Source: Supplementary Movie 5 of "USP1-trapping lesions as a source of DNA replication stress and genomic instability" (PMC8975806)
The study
USP1 removes ubiquitin from proteins such as the replication factor PCNA, and can also cut itself (autocleavage). The authors use human cell lines with altered USP1 to test what its activity and self-cutting do during DNA replication.

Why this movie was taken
It is one of three matching live-cell single-molecule movies (wild type, C90S, GG/AA). This one shows a human U2OS cell stably expressing HaloTag-USP1-C90S, a catalytically inactive form. A small fraction of the HaloTag-USP1 is labelled with JF646 dye, so spots report labelled USP1; a spot may sometimes hold more than one molecule. Cells also carried Cerulean-PCNA to select S phase; no separate PCNA panel is seen here. Methods: 1000 images at 30 ms each, averaged in fours to suppress freely diffusing molecules; the 250 frames fit this (about 0.12 s each). Printed clock 00:00 to 00:29, read as min:s. Single panel, false colour. The white outline is not explained (probably the nucleus); scale bar length not stated.

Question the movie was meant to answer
Where do labelled USP1-C90S molecules appear, and how long does each stay in place, for comparison with the other USP1 forms?

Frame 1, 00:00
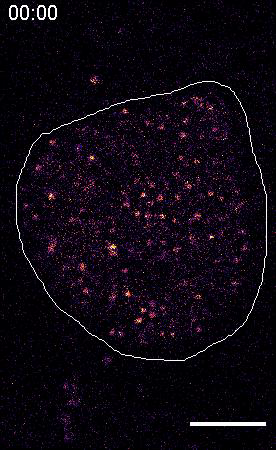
USP1, working with its partner UAF1, removes ubiquitin from chromatin proteins such as PCNA, the sliding clamp that tethers polymerases to replicating DNA. Ubiquitin on PCNA helps recruit translesion polymerases, so its removal limits that response. Cysteine 90 is the catalytic nucleophile, and the serine in C90S should abolish both substrate deubiquitination and USP1's self-cutting. Such mutants of other deubiquitinases can often still hold ubiquitin, so this USP1 might dock on its substrate without finishing the reaction. The movie tests how long it stays.

At the start, many USP1-C90S molecules are already held nearly still: dozens of compact spots lie within the outlined, probably nuclear, area and only a few beyond it. Averaging over about 0.12 s blurs fast diffusers, so these spots are probably molecules bound to chromatin or other slow structures, while the weak haze between them may include mobile or out-of-focus molecules. The spots are scattered, with some loose local groupings, but without PCNA shown I cannot assign them to replication sites. The brightest may hold several labelled molecules or sit nearer focus. Because only a small fraction is labelled, most USP1-C90S is unseen, and a single frame cannot give residence times.

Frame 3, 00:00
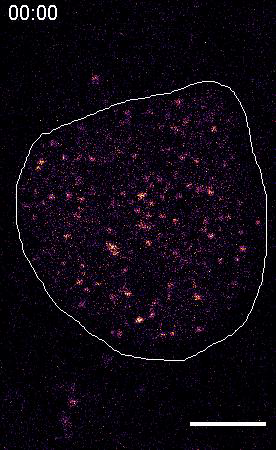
Over roughly a quarter of a second, part of the USP1-C90S population stays bound while other molecules come and go. Several spots keep their places through the whole interval, including a bright one and a close pair near the nuclear margin, so those molecules are held for at least about 0.24 s, probably on chromatin or a chromatin-bound partner. Losing catalysis therefore does not prevent stable docking, although ubiquitin on PCNA is only one possible anchor.

Other spots are shorter-lived. One at the opposite margin appears partway through and remains, while another in the interior fades to near background. These could be binding and release, but focus drift, dye blinking and photon noise could look the same. The large interior spot dims and then spreads, perhaps because neighbouring molecules overlap or one shifts slightly. A spot outside the outline also persists, so immobility alone does not prove chromatin binding. The interval is too short to compare residence times.

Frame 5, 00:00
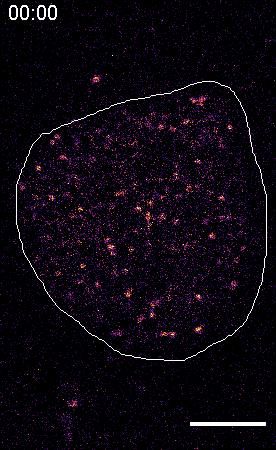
USP1-C90S keeps a stably held subset while other labelled molecules turn over around it. The close pair near the margin stays put again, so if these are the molecules seen earlier, their hold now reaches roughly half a second. Several interior spots also stay in place.

Elsewhere USP1-C90S seems to come and go. A bright molecule near the pair persists midway, then dims sharply, while a faint one nearby brightens at the end. At the pointed corner of the nucleus, a spot appears midway and broadens, perhaps through a second arrival or local motion. In the nuclear centre, several molecules briefly light up together, then mostly dim. That might be a shared docking region, but chance overlap would look similar.

Sudden dimming could be release, blinking, bleaching or loss of focus. The large interior spot brightens, then shrinks, consistent with several labelled molecules there, one or more of which may have gone dark or left.

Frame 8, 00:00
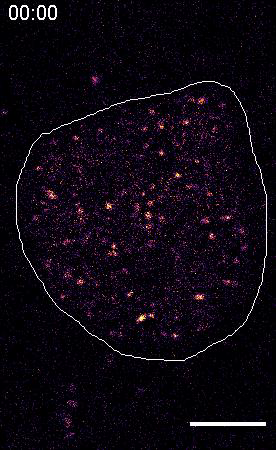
USP1-C90S keeps part of its population anchored for this further third of a second while other sites gain and lose molecules. Near the nuclear centre, spots recur at nearly the same positions, brightening midway and remaining at the end. This strengthens the idea of a shared docking region over chance overlap, though its identity is unknown. An isolated spot toward the right side also stays in place.

Some sites appear to turn over. A bright molecule near the lower margin vanishes in one step, and the close pair beside it is reduced mainly to one spot, so at least one member has left or gone dark. A nearby site brightens progressively, perhaps as more labelled molecules arrive or come into focus. In the upper interior, an elongated signal gives way to a compact spot that holds, possibly a molecule settling from slow motion into binding.

Another spot dims and rebrightens at the same place, as blinking or rebinding would produce, so a brief dark gap need not mean release.

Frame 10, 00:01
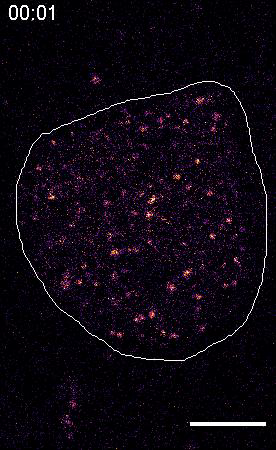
USP1-C90S stays docked at more than half of its visible sites across this quarter of a second, while the rest gain or lose molecules. Molecules in the upper interior, toward the right side and in the lower right of the nucleus hold position throughout, though some dim. In the central group, one site flares midway and then weakens while its neighbour brightens, further support for repeated occupancy there.

Other molecules are lost: two interior spots persist midway and are gone by the end, while two new ones appear together in the lower interior. One near the right margin is bright for only a single frame, a visit too brief to separate from a focus change or blink. The site that had been brightening near the lower margin now dims, as the spot beside it brightens.

The close pair near the margin, recently reduced to one, shows both members again, so that loss was probably blinking or rapid replacement, not lasting vacancy. Left of the lower centre, a compact spot now has a faint sideways tail, possibly a slowly moving molecule or overlapping neighbours.

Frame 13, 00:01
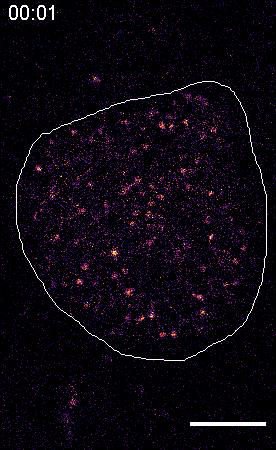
USP1-C90S stays docked at roughly half or more of its visible sites for another third of a second or so, while labelled molecules at the others turn over. The molecule left of the lower centre holds throughout and ends compact. Its sideways tail first resolves into a separate weak neighbour and then disappears, favouring overlapping molecules over one sliding. Molecules near the lower-left margin and toward the right side also hold.

The two recent arrivals in the lower interior are both lost in one step, so their visible stay was short. A new molecule then appears nearer the lower margin and remains, as new binding would look, although entry into focus is possible.

In the central group, the upper site fades while the lower one flares briefly, leaving several weak spots. This fits repeated short visits, but blinking could contribute. The left-margin site brightens, whereas a molecule just inside it persists before dropping sharply at the end. Such losses give visible lifetimes, not necessarily binding times.

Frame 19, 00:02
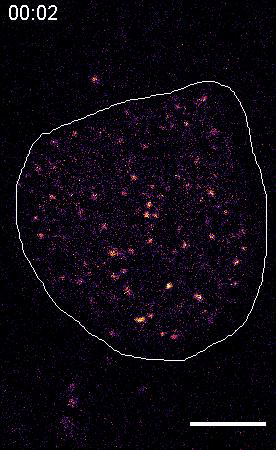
USP1-C90S keeps returning to the same few places in the nucleus, while some docked molecules outlast the roughly 0.7 s covered here. Spots near the lower margin and in the lower right of the nucleus hold position throughout despite fluctuating brightness. The close pair at the lower margin dims, then shows both members again. If these are the original molecules, their hold now approaches two seconds, but replacement between frames cannot be excluded.

The molecule left of the lower centre brightens, spreads and nearly disappears, then a sideways streak precedes a compact spot at the same place. Rebinding nearby would look like this; so would blinking with overlapping neighbours, so local motion remains possible there. The central group weakens, then resolves into three tight spots that last two frames, supporting a recurrently occupied region.

Elsewhere, the row in the upper interior fades after an early flare, and a bright molecule appears in the lower interior only at the end, too late to judge its stay.

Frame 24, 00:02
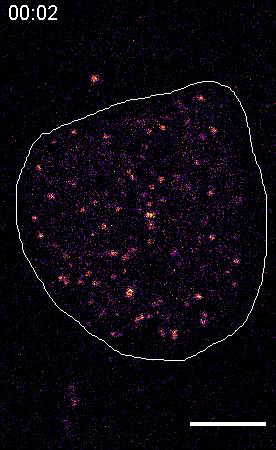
USP1-C90S keeps both long-held and short-lived molecules over this roughly 0.6 s. The lower-right molecule never leaves its place, and the spot outside the outline also persists. The bright late arrival in the lower interior proves brief: it weakens within one frame and is gone by the next. A nearby site does the opposite, fading almost to background, then brightening and staying to the end, for at least about 0.36 s. That is what a new binding event, or a dark molecule recovering, would look like.

In the central group, the three-spot pattern collapses, re-forms unevenly, then is dominated by its lower site. USP1 may be exchanging among neighbouring anchors, but blinking fits too. The pair near the lower margin persists, although the members alternate in brightness, so the pair's lifetime need not be one molecule's. The molecule left of the lower centre spreads and recompacts again, leaving local motion or overlap unresolved.

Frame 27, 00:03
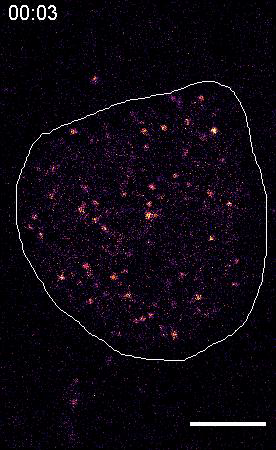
USP1-C90S again divides into held and briefly visible molecules over about 0.36 s. Those at the lower-right interior and toward the right side hold in every frame, while one in the upper right brightens without moving. A molecule in the left-centre interior flares sharply for two frames, then returns to its earlier level in the same place. A second labelled molecule joining and leaving an occupied site would look like this, as would a focus change.

Near the right margin, USP1 appears abruptly, very bright, then is much dimmer in the next frame but still there: an arrival whose stay cannot yet be judged. In the lower-left interior, one site flares and fades as its close neighbour appears and outlasts it, so exchange or a short hop is possible.

The bright molecule left of the lower centre weakens most at the end. The central group loses its lower member, spreads, then recompacts at its main site, supporting recurrent occupancy but not continuous binding by one molecule.

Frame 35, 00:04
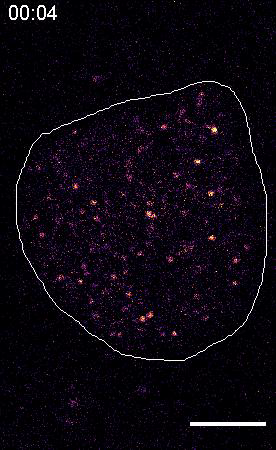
USP1-C90S loses one of its longest-held molecules in this interval of just under a second. The lower-right molecule, in place through earlier notes, stays fixed and is especially bright shortly before falling almost to background in one quick step. That abruptness fits release or bleaching of a single molecule, so its visible stay may understate its binding time.

A new site gains USP1 just right of and below the nuclear centre. A molecule appears early and keeps its place to the end, about 0.8 s, despite marked dimming; docking is likely, though a dark molecule recovering would look alike. A bright molecule in the upper right interior appears only at the end, too late to judge.

Elsewhere the upper-right and right-side molecules hold, the lower pair persists and brightens, and the central group weakens and recovers at its main site. The lower-left molecule repeatedly dims and returns in place, as blinking or rebinding would do. The immobile spot above the outline has faded.

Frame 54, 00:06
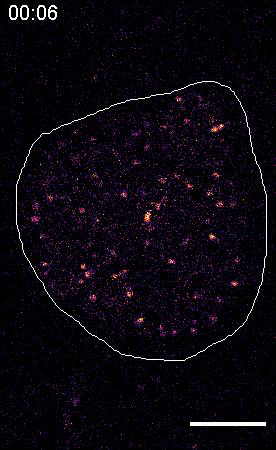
USP1-C90S shows its clearest long stays yet over these roughly two seconds, and several molecules judged too early before can now be followed. The one just right of and below the nuclear centre is still in place, fluctuating in brightness, so its docking may now reach about three seconds. A bright upper-right molecule dims and recovers in place, then gains a close neighbour, while another below it is lost early. On the right side, one site holds throughout, and a molecule that strengthens early beside a second held site lasts to the end. Unseen brief exchanges remain possible.

Other docking ends sooner: the left-centre molecule flares, returns to its former level, weakens and is gone, as if a second label briefly joined the site. Two neighbours in the lower left build up late. The central main site never empties and ends elongated, probably through a nearby arrival. The lower pair ends with one dominant member. The spot above the outline had only dimmed, and fades out at the end.

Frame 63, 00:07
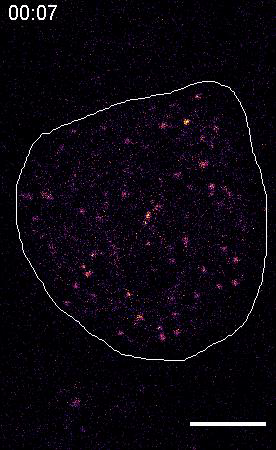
USP1-C90S loses several longer-held molecules within about a second, while a core set stays docked. The molecule just right of and below the nuclear centre holds for over half the interval, then drops out within two frames. Its visible stay was nearly four seconds if it was one molecule. A right-side molecule visible in every frame since the start, almost seven seconds, also drops out within two frames, as release or bleaching of one or a few labels would look.

Nearby on the right, one site dims progressively, and another empties late before a spot appears slightly displaced from it, more like a new arrival than the same bound molecule, although a short hop is possible.

The central main site dims, recovers as a compact spot and elongates again, its neighbour recurring beside it; together they remain the most persistent region. Two sites near the lower-right margin and two in the lower interior also hold. An upper-right molecule persists through dimming and ends bright, whereas the close couple beside it weakens. A spot below the outline stays fixed too, so some immobile signal is probably non-nuclear.

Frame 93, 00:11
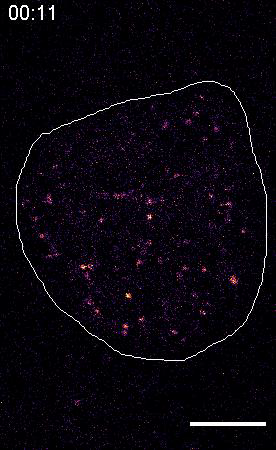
USP1-C90S stays at a core set of sites across this roughly 3.6 s, while other sites lose or gain molecules. Of the two neighbours near the lower-right margin, the lower is lit in every frame and ends bright, whereas the upper stays bright until it drops out within two frames just before the end, as release or bleaching would look. A lower-interior site also never goes dark and finishes among the brightest. All three places have been lit since the first seconds, so if each is one molecule these are stays of about ten seconds or more. No dark gap is seen, but replacement faster than a frame could still be hidden.

The central main site swings between bright and dim without emptying, then settles into a compact spot with a distinct upper neighbour. That favours separate anchors filled side by side over one stretched or moving molecule. Elsewhere on the right, USP1 flares strongly at a weakly occupied site, then fades within about a second, as a brief extra visit would.

The upper-right molecule dims early but stays visible in place. The spot below the outline vanishes, then returns in place, so disappearance need not mean final release.

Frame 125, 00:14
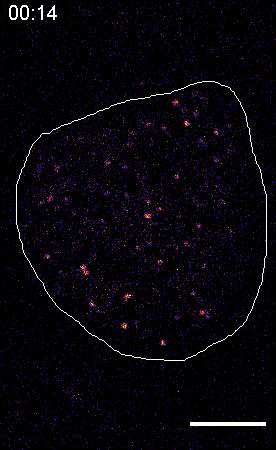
USP1-C90S keeps a small set of sites occupied through another 3.5 s or so, while a formerly strong site empties. The lower-right-margin molecule seen bright earlier drops sharply to a faint trace within about a second, and the trace is soon gone and does not return, by release or bleaching. In contrast, the central main site, one in the lower interior and one near the lower margin are lit in every frame. The central main and lower-interior sites have now been filled without a visible gap since the start, about 15 s, though replacement faster than a frame could be hidden.

The central upper neighbour falls almost to background, returns bright and weakens while the main site stays, further support for independently filled anchors. In the upper and upper-right interior, two occupied sites flare together for under a second, then return to about their earlier level; extra labelled molecules may have joined, or local focus changed. In the lower right, a newer molecule strengthens and lasts over a second while another above it stays filled, so these are two separate occupants, not one molecule hopping. A spot near the bottom margin appears too late to judge.

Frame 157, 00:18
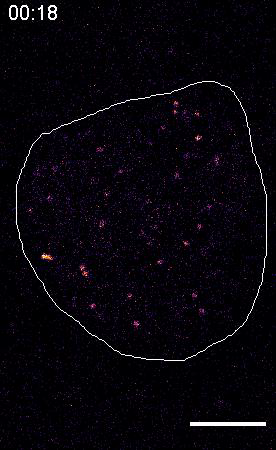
USP1-C90S vacates its most persistent site during this roughly 3.8 s. The central main site stays bright for about three seconds, lit in every frame since the movie began some 18 s earlier, then loses most of its signal in a single frame. That abruptness fits release or bleaching of one molecule. Weak flickers follow there before the site is nearly dark at the end. Its upper neighbour, stronger in the second half, outlasts the main drop by a few frames and then fades, so the two were lost separately, as independently filled anchors would be. Other sites stay visible in place, so global focus drift is unlikely.

Another upper-right molecule, visible without a gap for more than ten seconds, is also lost in one step. Docking continues elsewhere: right-side and lower-interior sites stay lit in every frame. The molecule near the lower margin vanishes in one step as another appears to its side within a frame or two, a new occupant or possibly a hop. The late bottom-margin arrival proves short-lived, gone within about a second.

The lower-left pair flares as one compact spot, then separates into two. A left-margin molecule, held throughout, abruptly brightens and elongates at the end, probably as a second labelled molecule joins beside it, although brief local motion is possible.

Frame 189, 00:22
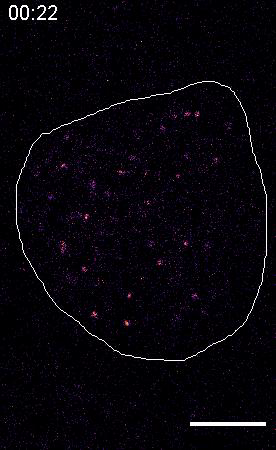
USP1-C90S keeps a core of at least eight sites lit in every frame over this roughly 3.7 s, among them two to the right of and below the nuclear centre, one at the lower right, one at the lower interior, one inside the left margin and the upper-right tip. If each is a single molecule, loss of catalysis still permits docking for many seconds. An upper-right molecule holds for about three seconds, then is lost, while a site above it empties in the first half.

The flare at the left margin ends within about 0.6 s, but the site returns to its earlier level and stays occupied for another second before fading, recovering briefly and going dark. An extra label's short visit to an occupied site would look like this. The lower-left pair persists until its lower member is lost at the end, leaving the upper one, as expected for two independent molecules. The lower-interior site dims for about a second without emptying, then recovers in place, so dimming need not mean release.

Near the lower margin, two sites empty and spots later appear just beside them, probably new occupants, although a short hop is possible. The central main site stays weakly occupied, brightens for a few frames and then goes dark, so its partial recovery is not a lasting hold.

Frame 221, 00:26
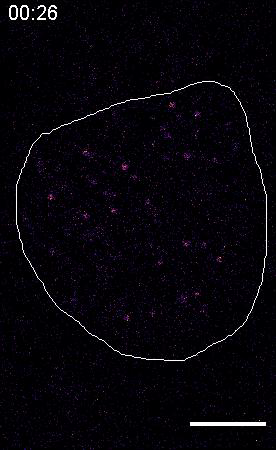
USP1-C90S ends its longest unbroken stay so far during this roughly 3.7 s. The lower-interior site, lit in every frame since the movie began, drops out in one step about a second in, after some 23 s. One label held so long, or molecules replacing each other faster than a frame, would look alike; the abrupt end fits release or bleaching of the last one. The sites right of and below the nuclear centre, at the lower right, inside the left margin and at the upper-right tip remain lit in every frame.

A new molecule appears farther to the right about 1 s in and stays to the end despite fluctuating, as new docking or recovery of a dark label would. Elsewhere, docking ends: the lower-left molecule holds for nearly three seconds of this interval, brightens shortly before and then vanishes in one step, fitting release or single-step bleaching. Two sites nearer the lower margin are also lost within about 1.3 s, and a spot soon appears slightly displaced from one of them, a new occupant or a short hop.

The left-centre site dims midway and recovers in place without emptying. A bright visitor near the right margin lasts about half a second. Fewer bright spots remain at the end, perhaps partly through cumulative bleaching.

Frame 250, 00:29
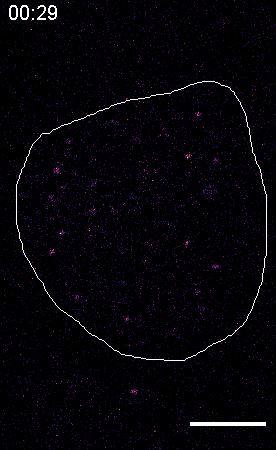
USP1-C90S keeps a few sites occupied to the end of the movie, although its visible population thins. One site right of and below the nuclear centre is still lit in every frame and has now been so for over 20 s, faintly at first and brightly for about the last 16 s. A neighbour closer to the centre, held about 17 s, is lost in one step midway. The lower-right site, lit since the start, weakens to a trace, while the upper-right tip holds steadily. If single molecules account for these, docking without catalysis can last many seconds; replacement faster than a frame could shorten that.

Two molecules in the left-centre interior persist for over two seconds, then both vanish within about half a second of each other, each in one or two frames, whereas one in the upper left strengthens midway and recurs to the end. The site inside the left margin flares for a single frame, probably an extra label's brief visit. Farther right, an occupied site empties and a spot appears slightly displaced in the very next frame, which favours a short hop, though a new occupant is possible.

Bleaching makes these visible stays poor estimates of binding time, and only comparison with wild type can show whether C90S prolongs docking.

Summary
USP1 removes ubiquitin from chromatin proteins such as PCNA; with cysteine 90 replaced, it should dock but not cut its substrate or itself. At 00:00, about 70 bright spots of labelled USP1-C90S are already held nearly still, scattered through the probable nucleus over a haze that probably includes mobile molecules. Through 00:04 roughly half of the spots seen in one frame are still in place a second later, far more than chance, while the rest fill or empty. The central main site is lit in every frame until about 00:18, when it loses most of its signal in one frame; its upper neighbour fades separately, and weak recoveries last until about 00:21. A lower-interior site lasts even longer, unbroken from the start to about 00:23, and also ends in one step. One site to the right of and below the nuclear centre is lit without a gap from about 00:07 to 00:29. Bright spots fall about six-fold and the haze also thins. Bleaching of the labelled pool is the likeliest cause, since a gradual loss of binding alone should not also dim the haze. USP1 therefore seems to combine brief visits with long docking without needing catalysis.

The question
Partly. The movie shows clearly where labelled USP1-C90S appears: at many scattered sites inside the outline from 00:00 to 00:04, with far fewer left at 00:29, and occasionally outside it. Visible stays run from a single averaged frame (about 0.12 s) to unbroken occupancy of about 18 s at the central main site and more than 20 s at a few others. Blinking, replacement faster than a frame, focus changes and bleaching prevent exact residence times. PCNA is not shown, so the anchor stays unknown. The matching wild-type movie starts with fewer spots (about 50 per frame against 73) but keeps a similar share in place two seconds later (about 42% against 45%). With one cell each, different labelling and no bleaching correction, this cannot say whether C90S stays longer than wild type or GG/AA.

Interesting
First, USP1-C90S filled adjacent central sites for some 18 s, with members brightening and being lost independently, which could mean a cluster of anchors, such as a replication focus. The occupancy is fairly certain, its identity is not. Imaging PCNA alongside, and comparing recurrence with randomly placed sites, would test it.

Second, visible stays span brief and many-second visits, perhaps searching contacts and ubiquitin-dependent docking. I am moderately sure of the spread, but not of two true classes. The longest stays often end in one or two frames, as release or bleaching of a single label would look. Tracking with time-lapse intervals to correct for bleaching, in cells carrying PCNA that cannot be ubiquitinated at lysine 164 or lacking UAF1, would test it.

Third, some immobile spots lie outside the outline: one above it through about 00:06, one below it fixed until about 00:10 and then recurring faintly for a few seconds, and one below it at 00:29. They could be cytoplasmic USP1, part of a neighbouring cell, or dye stuck to glass. The matching mock movie, without HaloTag-USP1, shows almost no nuclear JF646 signal but a few fixed spots beyond the nucleus, so stray dye is a real possibility. Their presence is clear, their origin uncertain. A nuclear and membrane marker in the same cells would help separate these.

